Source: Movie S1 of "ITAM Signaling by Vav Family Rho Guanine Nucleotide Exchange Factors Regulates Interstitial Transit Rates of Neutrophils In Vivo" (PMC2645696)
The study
The authors use two-photon microscopy in anaesthetised mice to film neutrophils during a bacterial infection under the skin of the footpad, and test what signalling through Vav family proteins does in their migration.

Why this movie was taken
It is the baseline, showing the animal's own neutrophils, with no cells transferred and no Vav mutation. The mouse is LysM-eGFP, in which neutrophils are brightly fluorescent (green). Listeria monocytogenes was injected into the footpad; imaging was about 20 min after infection. Red is blood vessels, filled with injected high molecular weight rhodamine-dextran; blue is collagen fibres of the connective tissue (second harmonic signal). The bacteria are not labelled. Single panel, a 3D rendering of a z-stack (planes 2.5 µm apart) in a box about 220 by 240 µm, axis numbers presumably µm. The printed clock runs from 0 to about 25 min, roughly 42 s per frame. The colour bar marked Time is probably for cell tracks; this is not stated.

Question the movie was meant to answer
Where are the neutrophils relative to the vessels and connective tissue, and do their position, movement and shape change over the recording?

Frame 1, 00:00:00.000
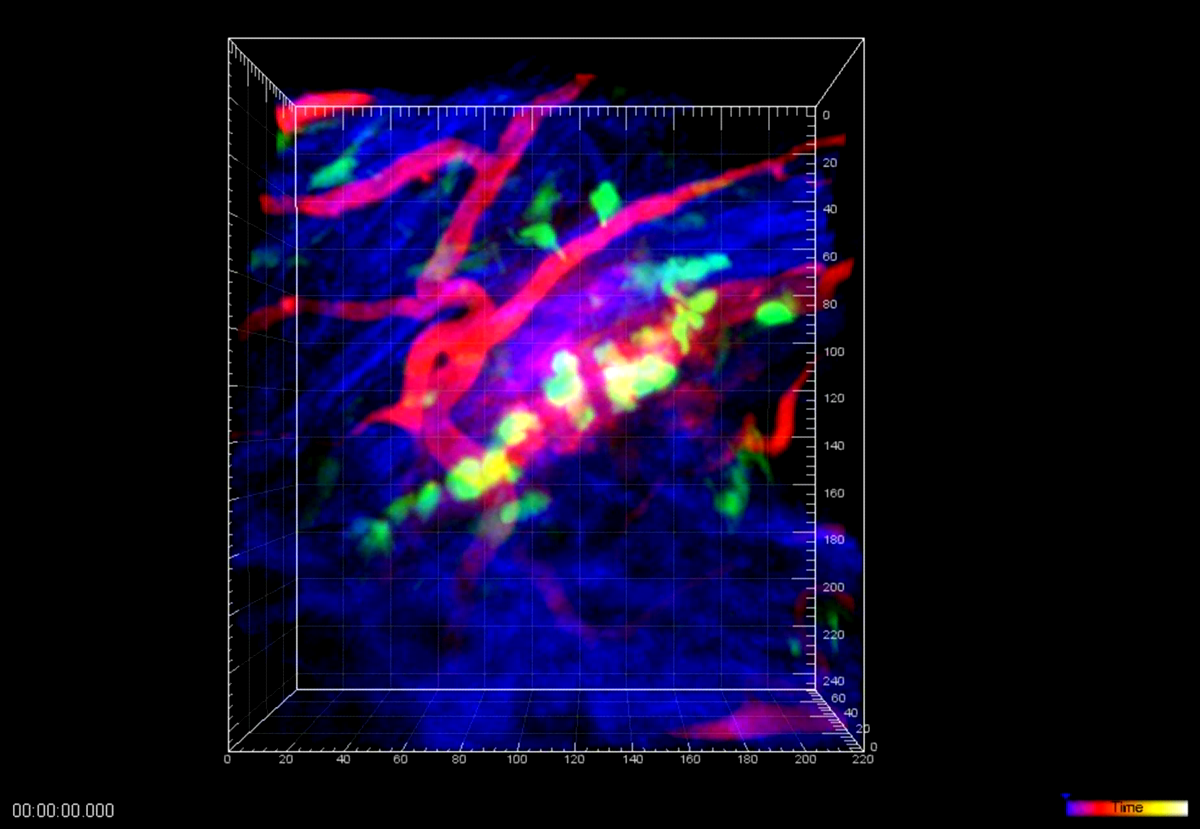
This is the dermis of a mouse footpad about 20 minutes after *Listeria* was injected: perfused vessels, a collagen matrix, and the neutrophils that must pass from one into the other. In inflamed venules generally, bacterial products and resident-cell alarms make the endothelium display selectins, integrin ligands and chemokines, so that neutrophils roll, arrest, crawl and squeeze through the wall, then move amoeboidly between fibres. Vav proteins, which activate Rho-family GTPases downstream of integrins and other receptors, could act at several of these steps; this recording sets the normal behaviour.

Recruitment is already under way. Many neutrophils crowd in a row over 100 µm long, following a blurred, dextran-containing band that is probably a venule, while the narrower, sharply outlined vessels nearby carry few. Their eGFP overlaps the dextran signal, which fits cells within or against this vessel, but a projected view cannot separate luminal from perivascular cells. The diffuse dextran around the band suggests plasma leakage, though out-of-focus signal could contribute. Most clustered cells are rounded, as if adherent or packed. A few cells lie apart in collagen-rich tissue, two with thin processes reaching a slender vessel; these could be emigrated neutrophils or LysM-expressing monocytes or macrophages. Movement cannot yet be judged.

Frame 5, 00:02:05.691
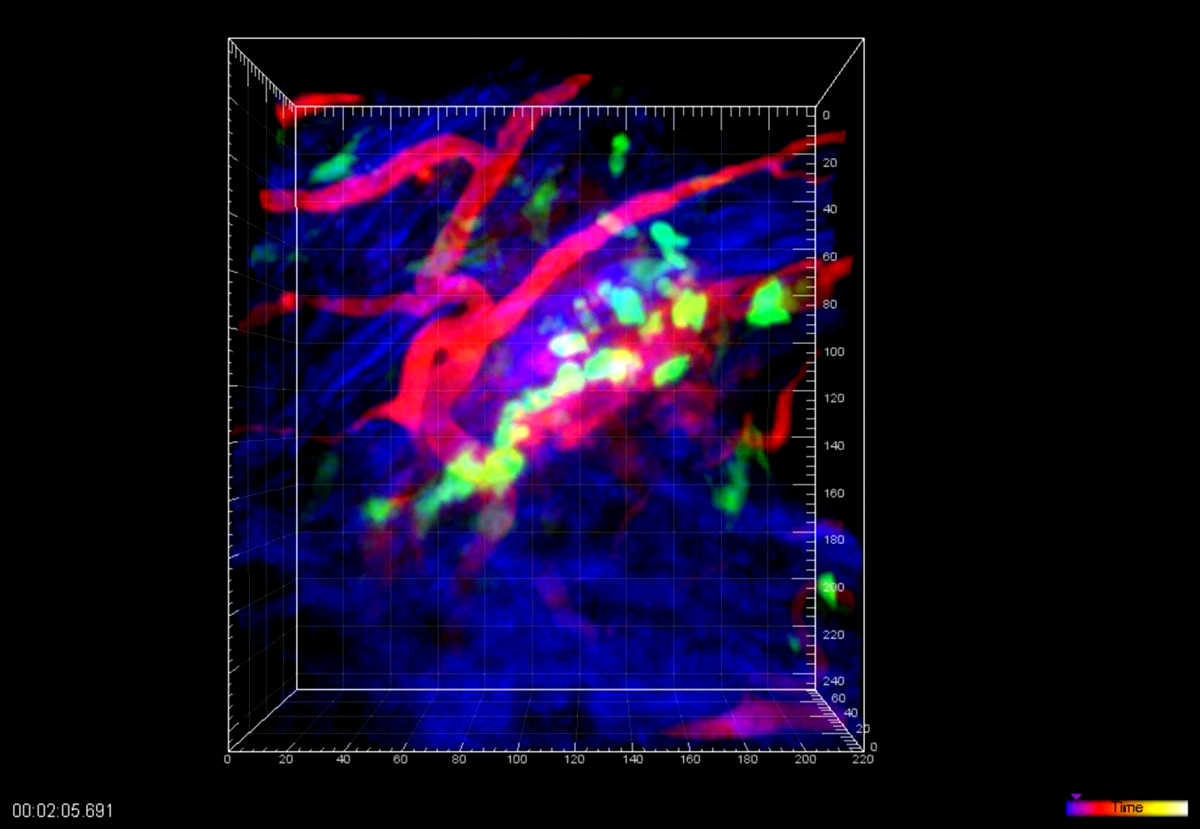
The neutrophils are crawling, and the group beside the probable venule is spreading on its side nearer the slender vessel. The main vessels hold their positions, so this is cell movement rather than tissue drift. Several separate cells now lie between the two vessels, while others form an almost continuous line along one edge of the dextran-filled band. This fits crawling along the wall plus dispersal into perivascular tissue, but no crossing can be followed, and neighbours are too close to track individually at 42 s intervals.

The two cells that reached toward the slender vessel lost those processes and moved away from it. One travelled roughly 20 µm in two minutes, becoming lobed and then elongated. The other apparently ran faster, about 25-30 µm in 84 s to the next vessel, where it overlapped the dextran as a compact spot with a tail behind, then faded; it probably changed depth, and entry into that vessel is not shown. Their speed and shape changes make neutrophils likelier than resident macrophages, and the processes were probably trailing tails, retracted by actomyosin contraction as actin pushed the front forward. Several dimmer eGFP-positive cells in the collagen barely moved, and may be resident myeloid cells.

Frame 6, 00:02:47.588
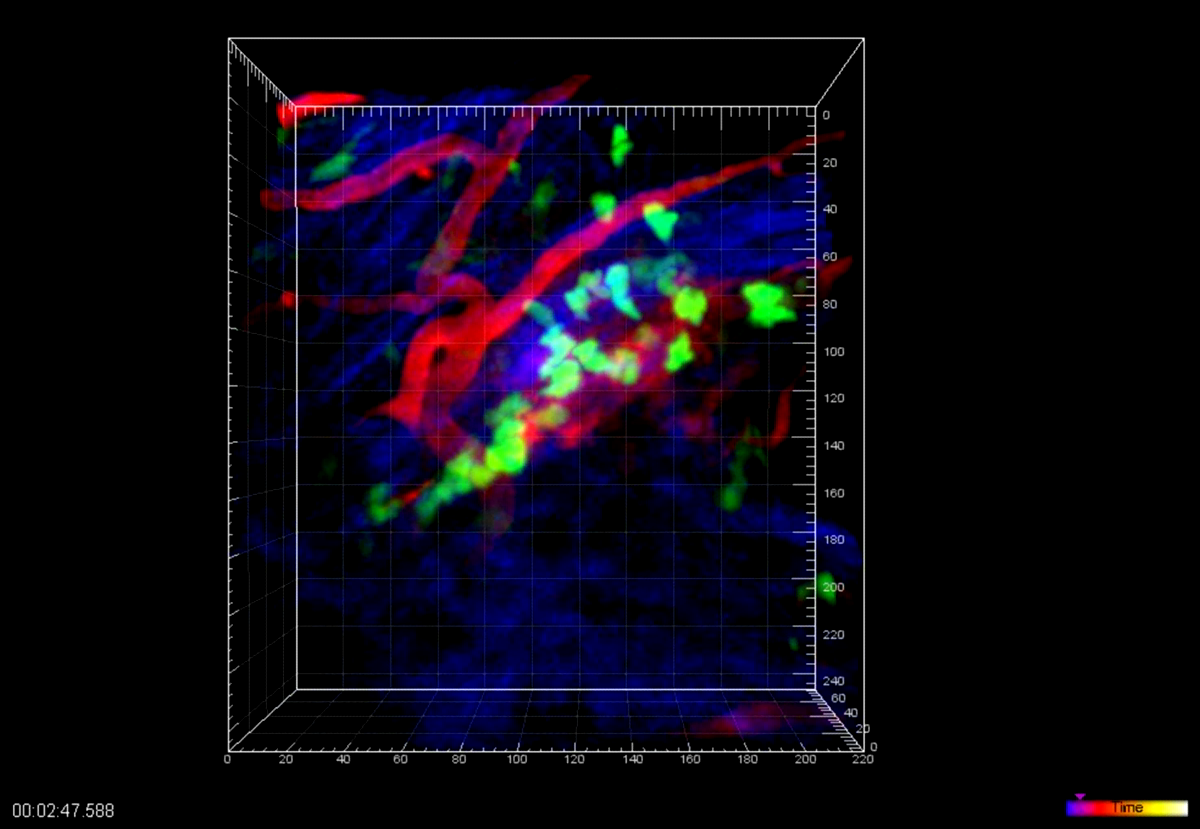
The neutrophils keep reshaping and crawling, and the line along the probable venule is breaking up. Near its middle the continuous row has opened into two groups, and cells that were rounded or smoothly joined now have lobes and notches. This fits neighbours extending and retracting actin-driven protrusions independently, rather than flowing as a stream, although cells at other depths could fill or open a projected gap.

Movement is uneven. A cell on the far side of the band shifted roughly 7 µm in 42 s, while a large neighbour turned from compact to lobed almost in place, perhaps probing or held by adhesion. Another cell now abuts the slender vessel, and one appears just across it, where a pale patch overlapped the vessel before. It may have passed over or under the vessel; entry is not shown.

Collagen and dextran dimmed together, probably an imaging change, so the weaker haze says nothing about leakage.

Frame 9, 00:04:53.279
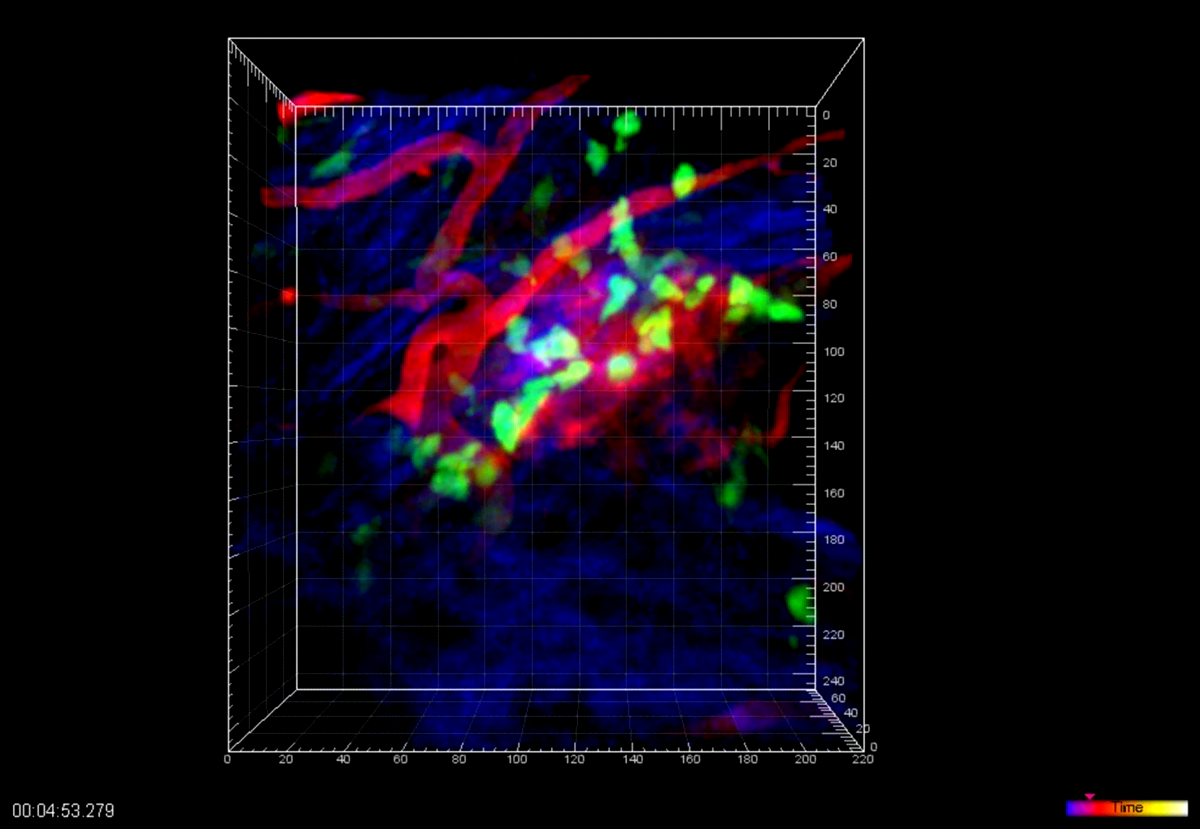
Neutrophils are dispersing from the crowded venule, several of them toward and past the slender vessel. The cell abutting that vessel stretched across it with a narrow tail, then shortened into a compact body on its far edge, moving about 20 µm in two minutes. This fits actin-driven extension followed by rear contraction. The cell already beyond it travelled similarly far into collagen, and another from the group now reaches the vessel, stretched to roughly 25 µm. They probably pass over or under this vessel; a chemoattractant could bias them, but at the venule's other end cells are regrouping, and faint ones now lie in the tissue beyond.

The large "lobed" cell separated into two bodies, so it was probably two touching neutrophils, not one probing.

Dextran haze around the venule has strengthened while the sharply outlined vessels changed little, which favours local plasma leakage, although depth blur remains possible. The dim cells still in place support a resident population.

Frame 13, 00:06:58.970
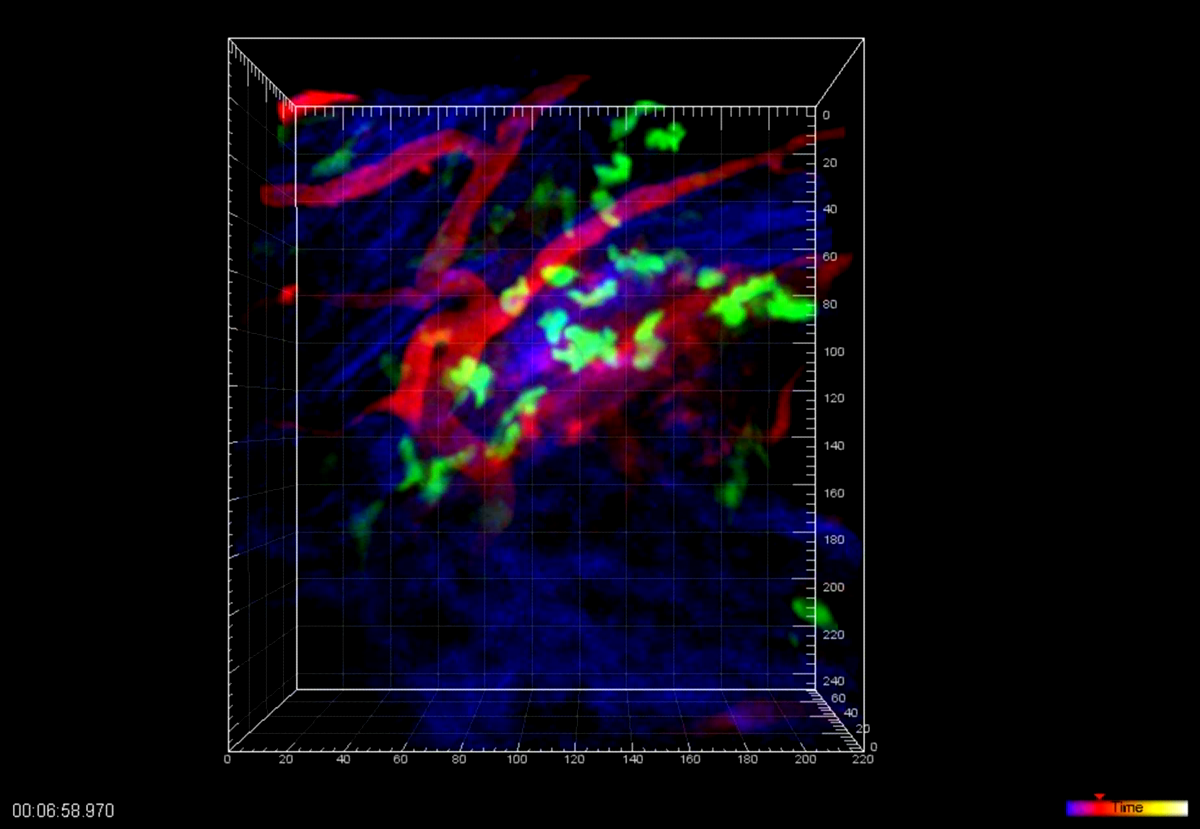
Neutrophils are leaving the venule mainly toward the slender vessel, several taking nearly the same route past it. The cell on its far edge moved about 18 µm further into the tissue in two minutes, stretching and then compacting. The "stretched" cell from the last note was probably two cells in tandem: the first is now beyond the vessel and the second straddles it. Following one another fits a shared chemoattractant or an easy path through the matrix; this movie cannot separate them.

The row on the venule's near edge has broken up. A large body from its lower end, perhaps more than one cell, moved over 20 µm to the slender vessel's wider part, and two other cells now abut that vessel. By contrast, the cluster at the venule's far end reshaped almost in place, so local adhesion or guidance probably differs.

The dextran haze has weakened again, so its earlier rise is poor evidence for progressive leakage.

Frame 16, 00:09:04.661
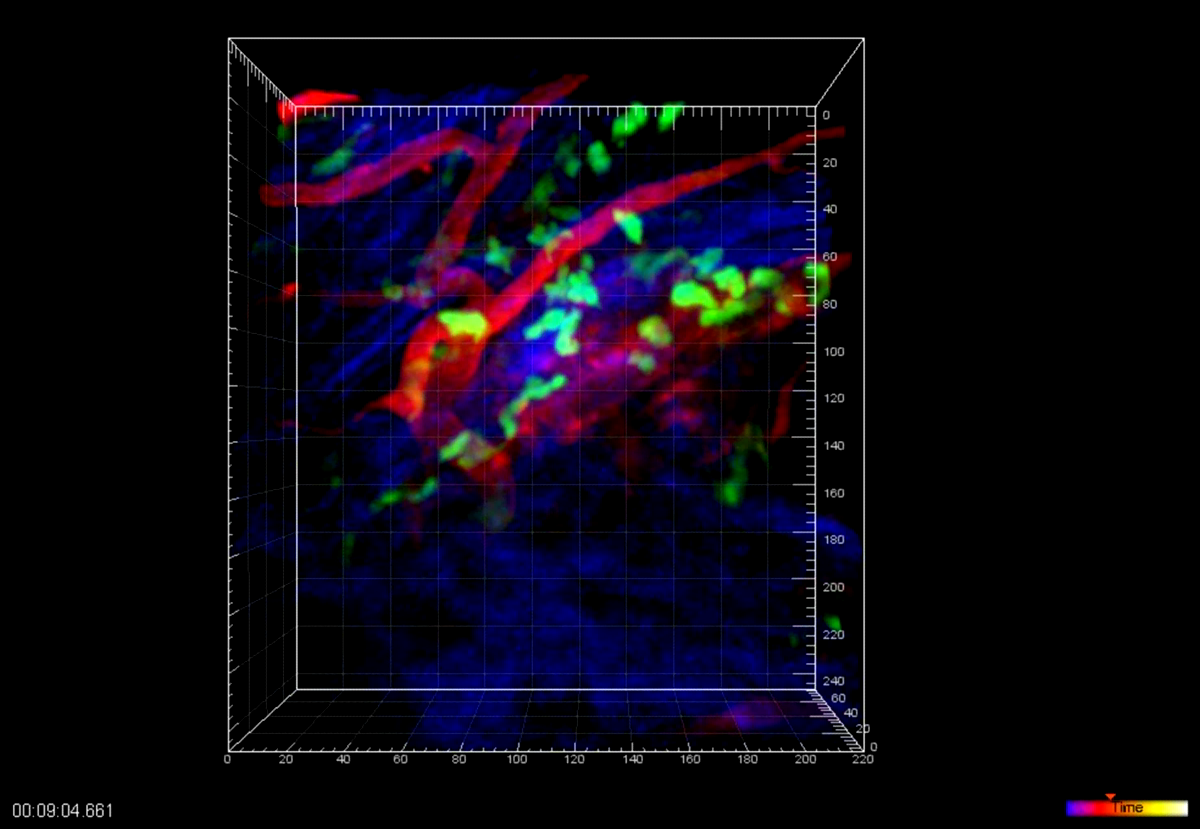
Neutrophils keep moving from the venule toward the slender vessel, now reaching it at several places rather than along one route. The two cells abutting this vessel in the last note have both passed to its far side, one narrowing as it crossed and then spreading into an irregular, branched shape in the collagen. Another from the intervening tissue has arrived farther along. Front extension followed by rear retraction would explain these shapes, and the broad front fits a shared tissue cue better than a single matrix path.

The large body moved about 20 µm as a unit and now lies flattened over the vessel's bend. It could be crawling on the outer wall; overlap does not show entry.

The middle group briefly surrounded a gap, then split into two groups nearer the vessel, while the venule's far-end cluster again mostly reshaped in place. At the opposite end, one cell stretched thinly into tissue away from the main movement, so directionality is incomplete. The dim, stationary cell beyond the venule still looks resident.

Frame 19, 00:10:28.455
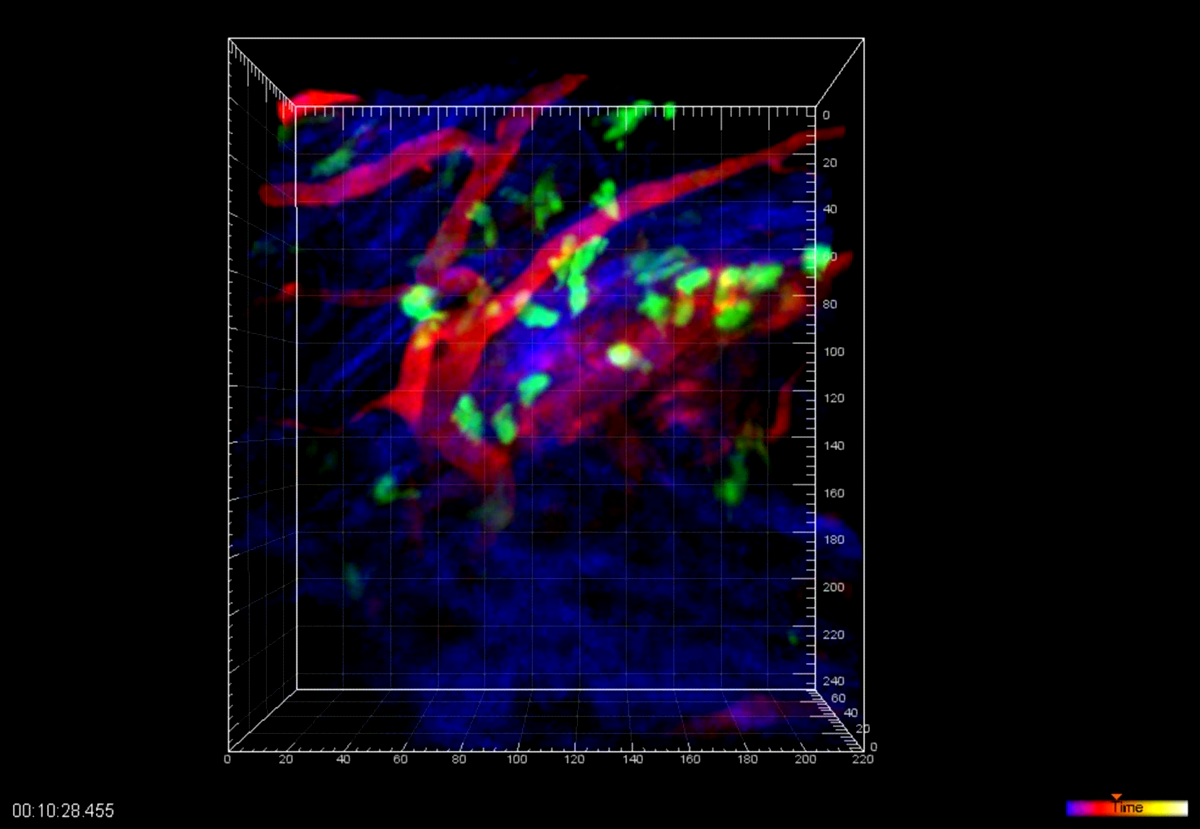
Neutrophils are still crossing the slender vessel's path, and one transit can now be followed. A cell on its near side moved over or under it and emerged beyond, its narrow rear still overlapping the vessel, about 15 µm in 84 s. The large body at the bend also slid to the far side as the dextran signal reappeared beneath it. Such quick, uninterrupted passage favours crawling around the vessel over entering it, though depth is unresolved. Cells already beyond travelled farther away, so the vessel is probably not their destination.

Near the venule's lower end, an elongated strand and its neighbours resolved into three separate, compact cells. The thinly stretched outlier also shortened toward its leading end, as expected when actomyosin pulls up the rear.

The far-end cluster is loosening, with gaps opening and cells spreading along the venule. A bright neutrophil over the mid-venule, where only a dim one lay before, may have moved in depth; emigration there is only a possibility.

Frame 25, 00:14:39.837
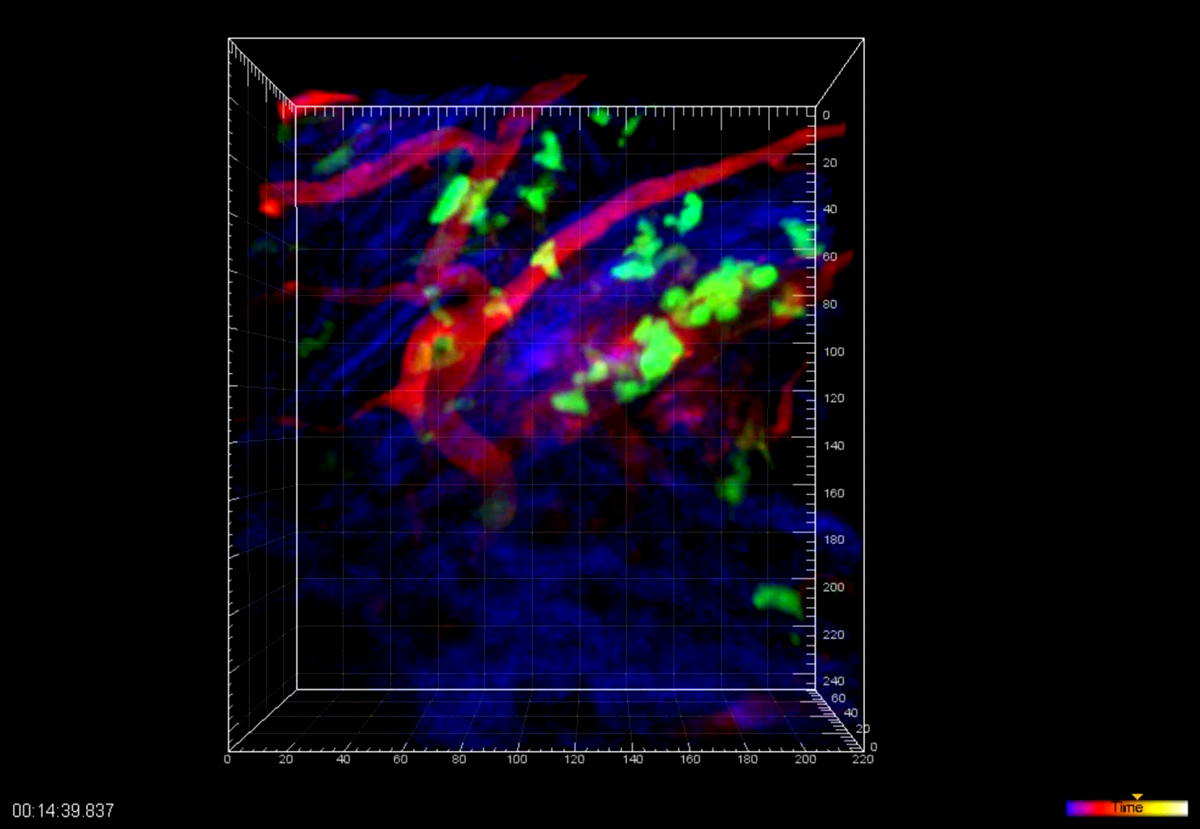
Neutrophils are repopulating the mid-venule while the earlier wave leaves, which suggests continuing recruitment. The lone bright cell there gained a neighbour within 42 s, then several more compact bodies, and they now form a crowded row reaching toward the venule's lower end. The eGFP-covered area over the mid-venule grew about fourfold while the far-end cluster did not shrink, so crawling from that cluster is unlikely to account for them. Arrest from blood followed by emigration, ascent from deeper tissue, or entry along the venule from outside the volume is plausible, but no wall crossing is resolved.

Ahead of them, the tissue between the two vessels partly cleared as cells passed the slender vessel, and the three lower-end cells faded near its bend, probably changing depth. The large body from the bend crawled about 40 µm in four minutes and lies elongated against the next vessel, showing sustained migration.

The far-end cluster no longer merely reshapes in place: neutrophils on its collagen side have separated and are heading toward the slender vessel. At a corner of the volume, a bright cell briefly overlapped another outlined vessel and stretched along it before disappearing, perhaps crawling inside or against it. Far from the venule, a neutrophil entered at the volume's edge, near where one had left about 3.5 minutes earlier. It may be the same cell returning, so it is not clear evidence of a second source.

